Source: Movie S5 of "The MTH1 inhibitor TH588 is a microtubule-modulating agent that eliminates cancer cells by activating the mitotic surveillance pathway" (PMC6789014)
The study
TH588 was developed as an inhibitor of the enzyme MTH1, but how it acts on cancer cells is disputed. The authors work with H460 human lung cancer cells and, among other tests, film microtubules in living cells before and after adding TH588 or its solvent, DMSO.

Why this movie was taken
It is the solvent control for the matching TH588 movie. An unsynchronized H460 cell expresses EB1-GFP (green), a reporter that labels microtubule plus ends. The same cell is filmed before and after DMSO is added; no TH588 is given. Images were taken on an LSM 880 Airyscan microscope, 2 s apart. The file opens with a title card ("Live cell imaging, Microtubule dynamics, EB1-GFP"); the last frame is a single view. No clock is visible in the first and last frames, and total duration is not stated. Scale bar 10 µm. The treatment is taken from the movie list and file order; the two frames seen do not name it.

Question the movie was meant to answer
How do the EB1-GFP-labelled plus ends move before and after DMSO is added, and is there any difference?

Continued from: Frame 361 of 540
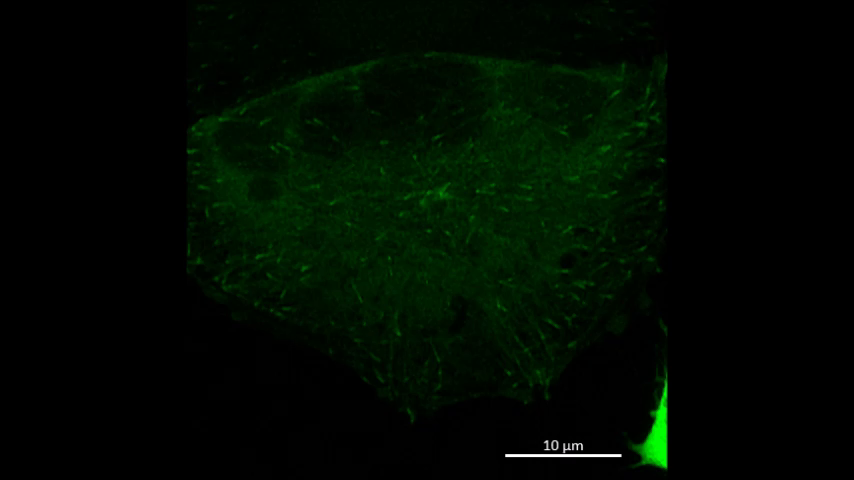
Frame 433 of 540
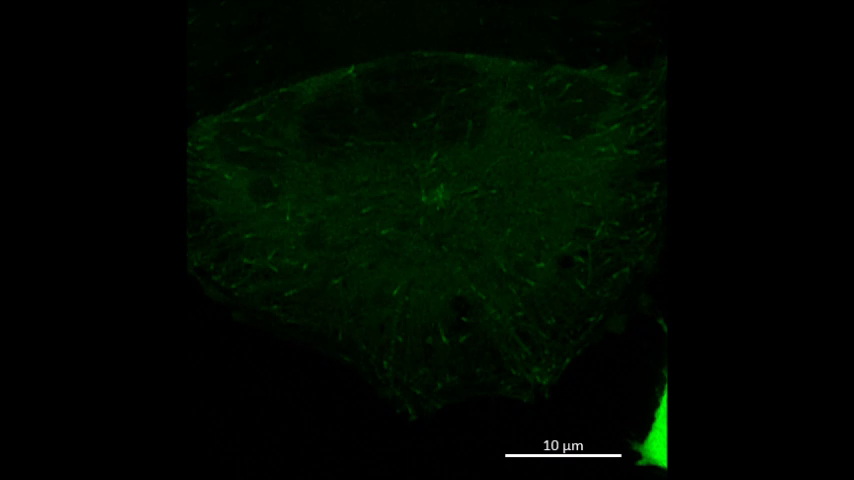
About 5 min into DMSO, the H460 cell keeps renewing its growing plus ends on an unchanged layout, as in the untreated footage. EB1-GFP comets that can be followed from image to image run almost all outward, at a median of about 0.32 µm per second. That is close to the 0.3 µm per second at the start of the baseline, so solvent has not slowed growth. Comets keep their short form, and the centre-to-edge lines and the convergence on the lower corners persist. Beside the small EB1-poor body toward the cell's right margin, a thin streak reappears along nearly the same path, probably because ends follow a shared bundle or one microtubule regrows.

The main juxtanuclear focus loses and then regains its short rays, fluctuating as before DMSO. The partner persists as a dimmer, broader patch that comes closer in projection, from about 1.8 to 1.4 µm. In other cultured cells separated interphase centrioles split and rejoin (PMC5918241), which would fit; a tilt of the pair out of the optical plane is also possible.

Diffuse cytoplasm and comets dim together, at nearly the same rate as in the untreated footage, which fits photobleaching better than loss of EB1 from tips. The larger EB1-poor areas hold their places, with comets crossing them; no spindle forms.

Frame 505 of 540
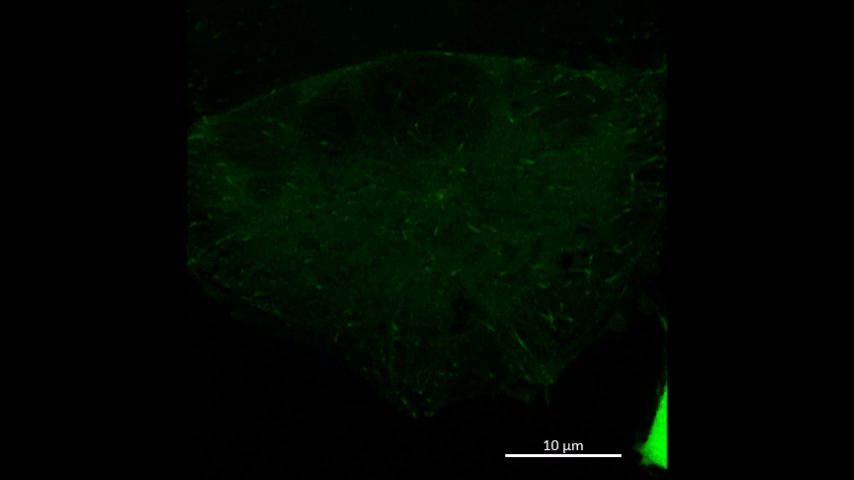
The H460 cell still launches microtubules from its juxtanuclear focus in DMSO, in bursts like those before treatment. The focus is first weak and compact, then gathers a dense star of EB1-GFP streaks. The streaks then lie about 2 µm out, and later 3 to 4 µm out, leaving the focus nearly bare. Followed image by image over about 8 s, single comets of this star move away from the focus at roughly 0.3 µm per second, so the clearing is a cohort of plus ends growing outward. The partner remains a dim patch roughly 1.3 to 1.5 µm away, with a few streaks of its own during the burst.

Comets stay abundant at the margins and along the lines to the lower corners, and most that can be tracked still run outward, at a median of about 0.3 µm per second. Streaks recur beside the small EB1-poor body near the right margin, supporting repeated use of a shared track. That body and the round one opposite keep their places and contrast while the whole signal slowly dims, so the focal plane has held and the dimming is mainly bleaching. No sustained loss of growth or change of layout appears, so DMSO has no gross effect here, though smaller changes could be missed.

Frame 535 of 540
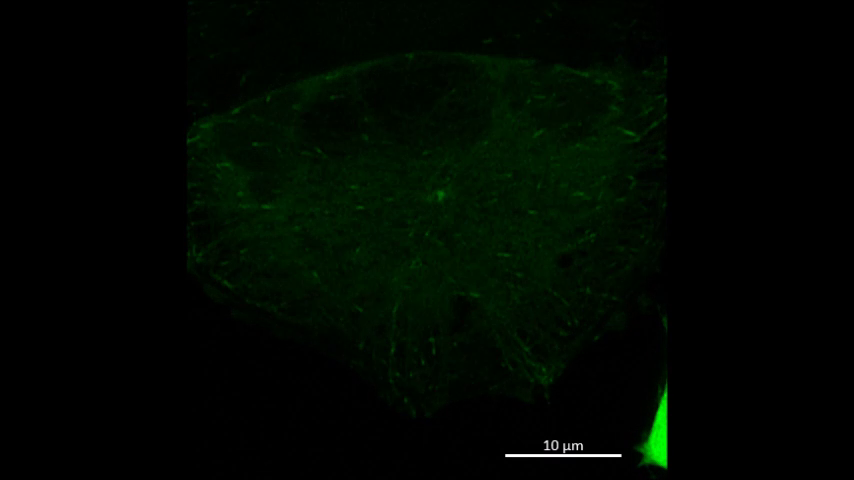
The H460 cell goes through another burst of microtubule nucleation in DMSO, supporting intermittent output from a stable organising site. The juxtanuclear focus starts compact and gains EB1-GFP streaks, first toward the nucleus and then as rays about 2 µm long toward the lower free edge. The streaks on the nuclear side move steadily away over successive images, so they are ends growing outward. The rays are then gone from the focus, which stays compact and bright. The changing direction suggests that separate microtubules start at different moments, and the loss of rays fits ends growing away or out of the optical plane, or stopping growth. The partner is now only a faint patch little more than 1 µm from the main focus in projection.

Comets remain abundant at the margins and on lines into the lower corners, where guided growth probably continues; those that can be followed still run outward at about 0.3 µm per second. The small EB1-poor bodies on both sides are unchanged.

Growth, nucleation and layout thus persist in solvent, with comets at least as fast as in the untreated footage, making DMSO alone unlikely to explain a gross collapse in the TH588 film. A small change in comet lifetime cannot be excluded.

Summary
In this interphase H460 cell, microtubules start at juxtanuclear sites and EB1-GFP marks their growing plus ends as roughly 1 µm comets that vanish when growth stops, so the reporter shows growth directly and shrinkage only by inference. Each part of the film holds 30 images, about 58 s at the stated 2 s interval. In the untreated footage (frames 91 to 265), two foci 2.6 to 2.9 µm apart, probably centrosomes or separated centrioles, seeded fluctuating bursts of comets. Comets that could be tracked ran mostly outward at a median of about 0.27 µm/s, many into the pointed lower corners. A card (frames 271 to 360) then marks 5 min after DMSO; the addition and first minutes were not filmed. From frame 361 to 535 the same cell still grew microtubules on the same layout, outward at about 0.32 µm/s, with bursts from one clear focus and a dim partner 1.1 to 1.8 µm away. Around frame 505 a star of streaks visibly grew away from the focus. Signal dimmed at the same rate before and after DMSO, as bleaching would. No spindle formed.

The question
The movie answers it for this one cell: no sign that DMSO impairs plus-end growth. Before and about 5 min after it, comets have the same apparent length (median about 0.7 µm when measured), similar density (about 21 and 19 per 100 µm², the small drop expected as the signal bleaches) and the same outward direction (86 and 93% of tracked comets). Median speed is slightly higher after DMSO (0.32 against 0.27 µm/s). Speed also drifted within the baseline, from about 0.3 to 0.2 µm/s, so this is not good evidence of a solvent effect. The same measures do detect a drug effect: in the matching film, 5 min after TH588, comets became shorter, about 40% sparser and several-fold slower (about 0.15 µm/s). Only the brighter, longer-lived comets could be tracked, so lifetime is not well compared, and a response that recovered within 5 min would be missed.

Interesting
First, the paired foci (2.6 to 2.9 µm apart, slowly widening, frames 91 to 265) become one bright focus and a dim partner whose projected distance shrinks from 1.8 to 1.1 µm (frames 361 to 535). Interphase centrioles in other cultured cells split and rejoin (PMC5918241), so they may be rejoining here; a tilt out of the thin optical plane would also dim one and shorten the distance. I am confident of the change, not the cause. Z-stacks with centrin and γ-tubulin markers, in several DMSO-treated and untreated cells, would distinguish these.

Second, streaks around the foci come and go in bursts, before and after DMSO (clearest around frames 175, 247, 421 and 487). Nucleation or release may be intermittent, though ends leaving the plane could mimic this; moderately sure. Counting comets leaving the centrosome in fast volumetric imaging, against a random-nucleation model, would test it.

Third, comets repeatedly run into the same pointed lower corners along shared lines, before and after DMSO, and faint continuous lines appear there. Bundles may guide growth toward adhesions; the convergence is clear, the mechanism a guess. Co-imaging tubulin and paxillin, then disrupting adhesions, would test it.

